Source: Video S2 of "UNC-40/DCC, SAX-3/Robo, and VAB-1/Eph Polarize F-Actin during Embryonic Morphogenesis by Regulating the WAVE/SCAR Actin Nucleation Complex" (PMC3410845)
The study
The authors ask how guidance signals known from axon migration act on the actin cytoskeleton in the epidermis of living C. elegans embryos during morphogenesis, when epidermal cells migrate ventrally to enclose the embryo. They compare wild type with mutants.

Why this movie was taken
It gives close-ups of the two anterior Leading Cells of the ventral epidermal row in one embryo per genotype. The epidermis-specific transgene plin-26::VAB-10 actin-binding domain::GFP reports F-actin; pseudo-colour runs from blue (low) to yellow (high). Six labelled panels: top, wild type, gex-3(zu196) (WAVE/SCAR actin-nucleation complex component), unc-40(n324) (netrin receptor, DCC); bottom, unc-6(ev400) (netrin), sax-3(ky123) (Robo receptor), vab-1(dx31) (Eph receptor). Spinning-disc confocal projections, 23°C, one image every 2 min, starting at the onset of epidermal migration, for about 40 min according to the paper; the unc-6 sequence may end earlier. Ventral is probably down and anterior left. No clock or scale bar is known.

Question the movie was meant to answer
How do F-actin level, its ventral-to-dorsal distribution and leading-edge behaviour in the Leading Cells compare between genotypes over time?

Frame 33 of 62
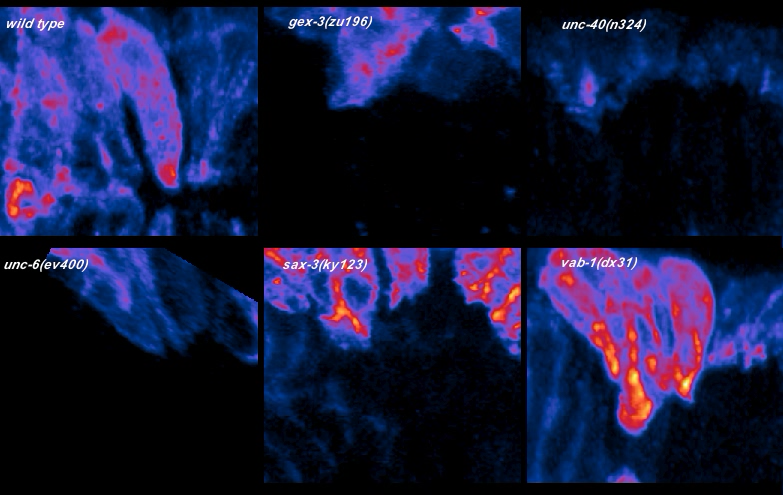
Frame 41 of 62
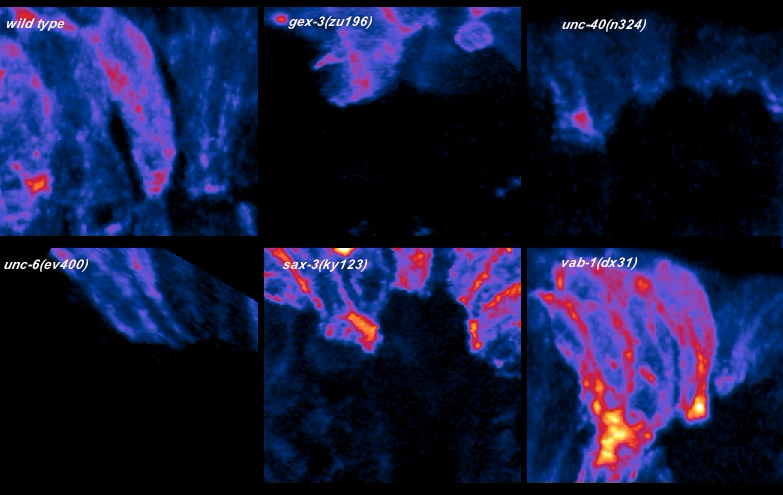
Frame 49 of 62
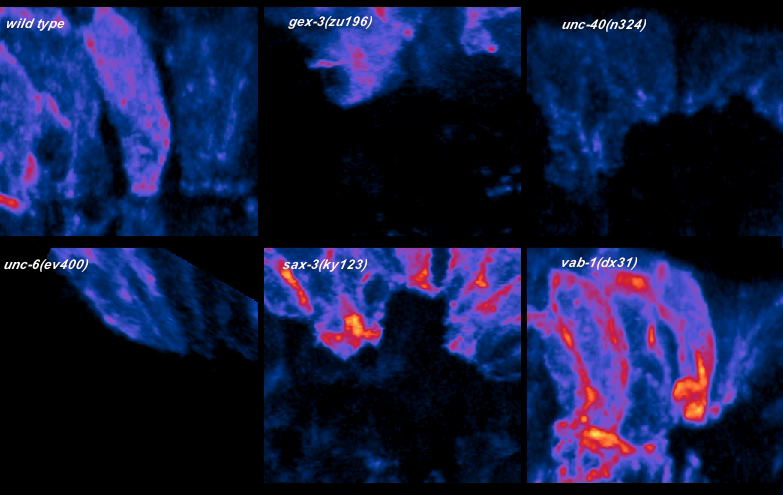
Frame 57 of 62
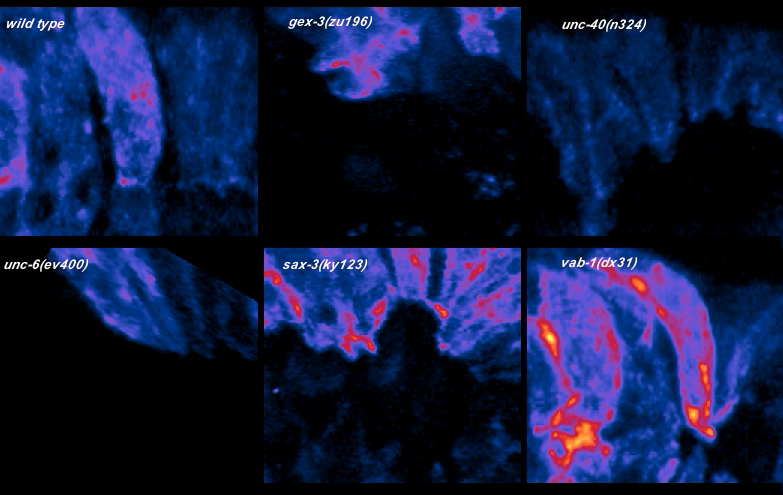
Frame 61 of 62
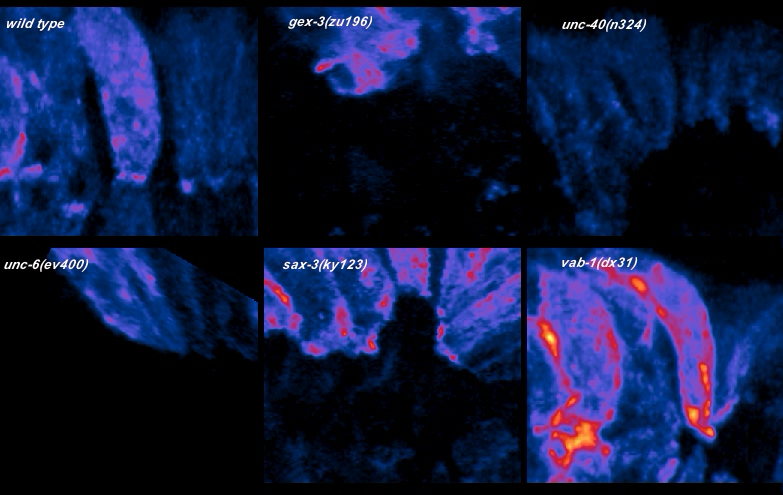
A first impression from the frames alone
A saturated vab-1 actin mass opens around an F-actin-poor centre on the neighbour-facing side, then vanishes. Seen: a hooked focus (frame 49) becomes a two-lobed saturated mass (frame 52), then a ring with a darker centre and one bright side (frame 54), and is gone by frame 55, while the streak on the posterior side of the tip persists. The mass bulges out beyond the cell's anterior outline and the outline is slim again afterwards. It is much larger and slightly longer than the wild-type flares. Inference: the hollow centre suggests actin surrounding something (a corpse, a macropinosome, a bleb being re-covered by cortex, or a neighbour's tip), not a solid contractile knot. Losing VAB-1 may enlarge or prolong a normal event. One cell in one embryo.

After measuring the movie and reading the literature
Brief bright actin rings in normal embryos too
A bright actin mass that briefly forms a ring-like shape at the tip of a migrating worm skin cell lacking the Eph receptor also appears at the same tip in normal embryos, so it is not peculiar to the mutant; it may be the cell engulfing something, but no test available here shows that.

What would decide the mechanism (a corpse or membrane marker, fast 3D imaging, engulfment mutants) is not available, so the cause is untested.

The bright event is real. Each image is stored twice, so it spans three time points, and its end rests on one image because the vab-1 panel then freezes. Saturated pixels at the tip run 0, 0, 428, 194, 0 over frames 47 to 55. A hook becomes a C and then a ring-like shape whose posterior side is a streak that was there before and after; the new part is an anterior lobe.

One part of the first description does not hold. The centre is not poor in F-actin: at frame 53 it measures 0.33 against 0.35 in the cell body, and in two wild-type rings it is equal to or brighter than the body. It looks dark beside a saturated wall. Two shape scores for hollowness did not separate events from controls.

The tie to VAB-1 also fails. By eye I found seven such transient bright events, five of them in wild type. Three of the seven are at the posterior Leading Cell tip: one vab-1, one wild type in the same movie (frame 23, a near copy), one wild type in Video S3. The authors' Figure 3 shows an unlabelled wild-type ring. Larger size in vab-1 cannot be judged from one event on a clipped display with unknown scale; it is not clearly longer.

What might it be? The clearest case, Video S3, goes cap over a round body, ring, plug, shrinking spot. That looks like engulfment, and ventral epidermal cells do engulf dying cells around ventral enclosure with F-actin under their pseudopods (PMC6107108). But the vab-1 event runs in a different order, opening before it disappears, and the best studied corpses die somewhat later. I give engulfment about 50% and a dying cell about 40%, with a bleb, macropinosome or plain cortical flare as the main rivals.

The source text does not mention engulfment. What remains as new is small: ring-like flares at migrating Leading Cell tips, three events in three recordings. Imaging this reporter every few seconds with a corpse marker, and in ced-3 embryos where programmed death is blocked, would settle it: rings caused by corpses should go.

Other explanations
1. Bleb or macropinosome, or cortical actin flare around ordinary cytoplasm: about 30%; the centre at cell-body level and the later dark interiors behind the tip at S3 f45-47 and vab-1 f55 fit this.
2. New anterior actin lobe projected beside the permanent posterior streak, giving a ring only in the vab-1 projection: about 15% for this event; the wild-type S3 f39 ring cannot be explained this way.
3. Actin at contact with an unlabelled or neighbouring cell: about 5%.
4. Loss of VAB-1 as the cause: contradicted by 5 wild-type events. VAB-1 changing size or duration: untested (n=1 mutant tip event), under 10%.
5. Display or splice artefact: frame pairs and the freeze limit the record but three distinct images show the event; under 2%.

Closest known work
Nearest, PMC6107108 (passages opened): ventral hypodermal cells engulf corpses C1-C3 around ventral enclosure; GFP::moesin marks actin under the pseudopods. Same: tissue, approximate stage, actin around a round object. Differs: identified corpses and cells; no VAB-1, no identified Leading Cell tip. What is left as new: only that similar-looking transient rings occur at migrating Leading Cell tips (3 events, 3 recordings).
PMC8769646 (passages opened): same corpses, about 330 min, autophagosomes. 
PMC3355063 (passages opened): MOESIN::GFP circle around apoptotic cells, in muscle.
PMC6819981 (passages opened): NDK-1 and DYN-1 on pseudopods around C3.
PMC3285579 (abstract only): VAB-1 to actin regulators in growth cones. One search for VAB-1 in engulfment found nothing on it.

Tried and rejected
Glitch: rejected. Mutant-specific event: rejected by 5 wild-type events. Size comparison: abandoned, clipped display and unknown vab-1 scale (best S1 match 0.77 against 0.95 for wild type). Closed-hole threshold: failed its positive control. Grey-scale basin depth: picks out the centres of vab-1 f53 and S3 f39 but not wild-type f23, and finds equal depths in S3 f43 and between cells. Directional wall score: not specific, 6 of 9 controls score at least 10 of 12. First gallery script failed.

